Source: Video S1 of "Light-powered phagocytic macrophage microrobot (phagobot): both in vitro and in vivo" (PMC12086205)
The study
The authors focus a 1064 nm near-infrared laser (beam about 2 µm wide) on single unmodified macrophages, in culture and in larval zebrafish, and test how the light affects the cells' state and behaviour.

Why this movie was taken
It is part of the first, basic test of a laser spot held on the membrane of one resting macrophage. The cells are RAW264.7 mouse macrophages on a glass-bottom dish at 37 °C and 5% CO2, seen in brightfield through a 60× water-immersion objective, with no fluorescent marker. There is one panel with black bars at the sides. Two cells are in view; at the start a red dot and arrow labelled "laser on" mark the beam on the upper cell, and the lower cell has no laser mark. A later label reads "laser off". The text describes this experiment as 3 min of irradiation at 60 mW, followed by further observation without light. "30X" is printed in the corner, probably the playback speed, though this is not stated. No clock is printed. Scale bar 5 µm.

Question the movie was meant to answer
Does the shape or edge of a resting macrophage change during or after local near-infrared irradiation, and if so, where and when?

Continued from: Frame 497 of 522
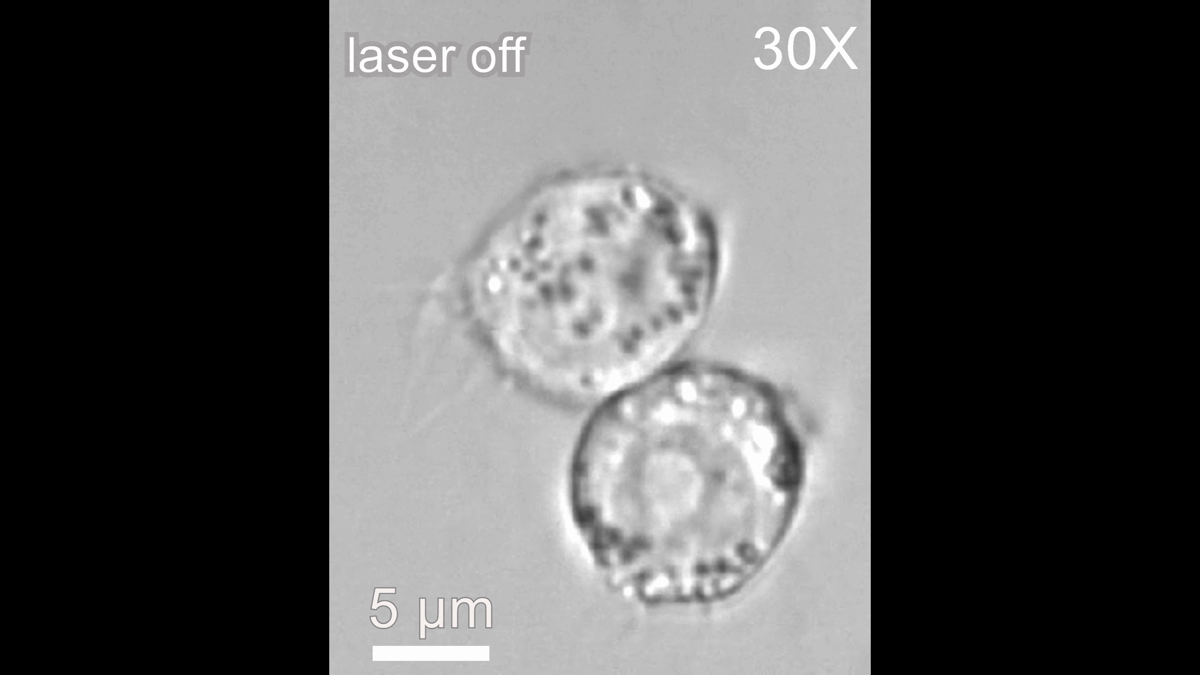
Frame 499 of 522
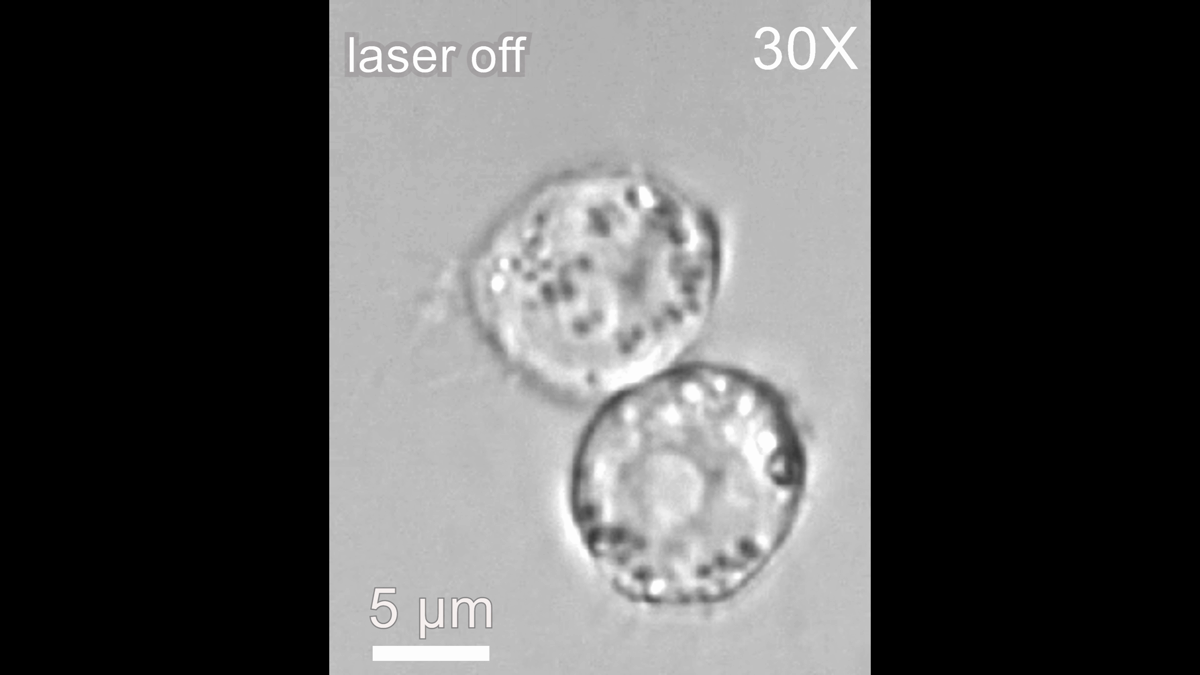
Neither macrophage shows a clear new response over these two frames. Both bodies and their main granules shift together by only about 0.1-0.2 µm, while fine detail changes across both cells at once, pointing to small drift with refocusing rather than coordinated remodelling. They follow directly on the held frames, so more than the 2-3 s of playback may separate them.

The irradiated cell's straight hairs fade and a knotted tuft stands out just outside a smooth, rounded margin. As at frame 441, a small change of plane alters how much of each is seen. This supports a three-dimensional front with ruffle and filopodia-like processes at different heights, so the hairs need not have retracted. It also makes my frame 497 reading of apex retraction less secure, since focus may explain more of that blunting.

The neighbour's dark shoulder patch resolves into a ring about 1 µm wide with a bright centre, probably a vesicle or a ruffle fold seen end-on. A macropinosome is possible, but no cup closes in view. Its faint outer veil fades too, without clear evidence of retraction.

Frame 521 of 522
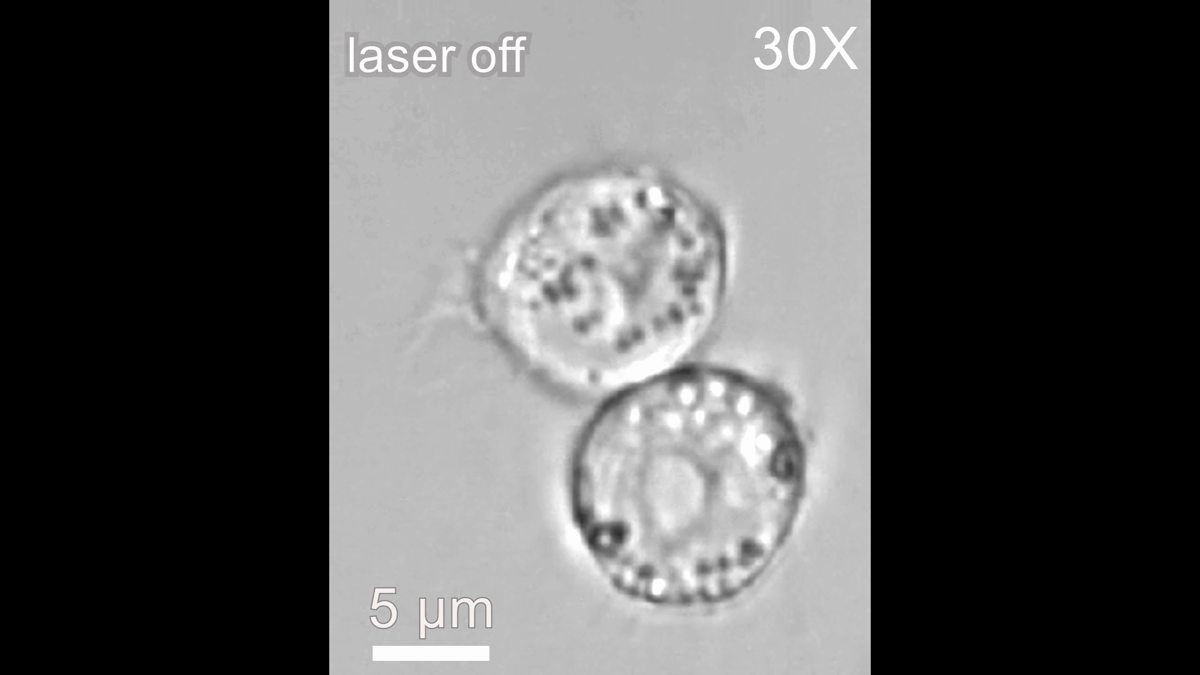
The irradiated macrophage ends the movie with thin processes still on its formerly lit side, about 5.5-9 min after laser-off, but without spreading or migrating. Its knotted tuft gives way to a slender, forked strand reaching about 3 µm from the margin. The margin there and the upper granules shift roughly 0.3-0.5 µm away from the processes while the lower granules barely move, so the body is probably rolling slightly, perhaps tethered by filopodia or retraction fibres. Focus may again explain part of the tuft's change.

The neighbour keeps its outline and shoulder ring, while its elongated lower granule cluster gradually becomes a compact dark ring about 1 µm wide. Vesicles regrouping or turning could produce this; fusion is not shown.

Overall, this movie supports delayed, local protrusion that begins near the end of irradiation and outlasts it. Actin assembly remains the likeliest cause, but the irradiated cell's own veil away from the beam, the neighbour's spontaneous ruffling, cell-cell contact and a sample of one irradiated cell leave causation unproven.

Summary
A macrophage's outline reflects a balance between cortical tension, which keeps it round, and actin assembly, which pushes membrane outward. Both cells begin rounded. With the beam on (frames 81-185), the irradiated cell rolls and rocks by a few degrees, puts out a faint veil at its upper margin, away from the beam (clear from about 140, almost gone by 241), and advances its lit-side margin only slightly. A pointed wisp appears there at 186-187, just before the laser-off label at 188. Each frame is about 1 s if playback is 30× at 30 frames per second, or about 1.7 s if the 108 lit frames cover the full 3 min; held frames before 186 make the wisp's timing less certain. By frame 279, about 1.5-2.5 min later, the wisp has become a forked process with a cluster of fingers beside it, probably filopodia within a ruffle, built by local actin nucleation that outlasts the light. The cell tapers toward them around 303, blunts by 375-419 and tapers again near 481. Between 375 and 439 the longest strand kinks and swings toward the neighbour's side; it does not simply retract. Straight hairs reach 5-6 µm at 497, and a forked strand remains at 521. Focus changes make some apparent growth and loss uncertain. The unlit neighbour ruffles throughout, and briefly forms a probable bleb, but makes no finger cluster. Neither cell clearly migrates along protrusions.

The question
Partly answered. The irradiated macrophage's edge does change, at the margin beside and just below the beam. Little specific to the light occurs during most of the irradiation: to 157 the only new protrusion is the veil away from the beam, and 185 shows only a blunt corner on the lit side. Thin membrane appears there by 187, then lengthens and branches after laser-off (217-279). Processes stay on that side to 521, while the body tapers only intermittently (303, 481). The location and timing suggest a delayed local response. However, a slight bulge was already there at frame 81, the neighbour ruffles without a laser mark, the two rims first meet in the same step as the wisp appears, and only one irradiated cell is shown. The movie therefore cannot establish causation or show whether heat, calcium or force is responsible.

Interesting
1. New fingers arise beside the first after the light ends; the second grows from about 0.4 to 2.4 µm between 217 and 241. Actin-activating signals may sustain themselves at the cortex. New fingers are fairly clear; the mechanism is a guess. LifeAct with Rac or Cdc42 sensors, Arp2/3 inhibition, and sham or off-cell beams would test it.

2. The irradiated body shifts about 2-3 µm toward its neighbour, sideways to its protrusions; a gap at frame 81 closes to a first touch at 186-187 and apparently lasting contact by about 303. Rolling or cell-cell adhesion could explain this. The shift is clear, its cause unknown, and contact makes the neighbour a less independent control. Isolated cells, fiducial beads and interference reflection imaging of adhesions would help.

3. The longest strand kinks and its outer part swings round (about 400-470). In other cells, twisting of the actin core makes filopodia sweep and buckle (PMC8960877); a tip stuck to the glass while the cell rolls could do the same. The bend is fairly clear; the cause is a guess. Labelled actin with z-stacks, and imaging of tip adhesion, would separate these.

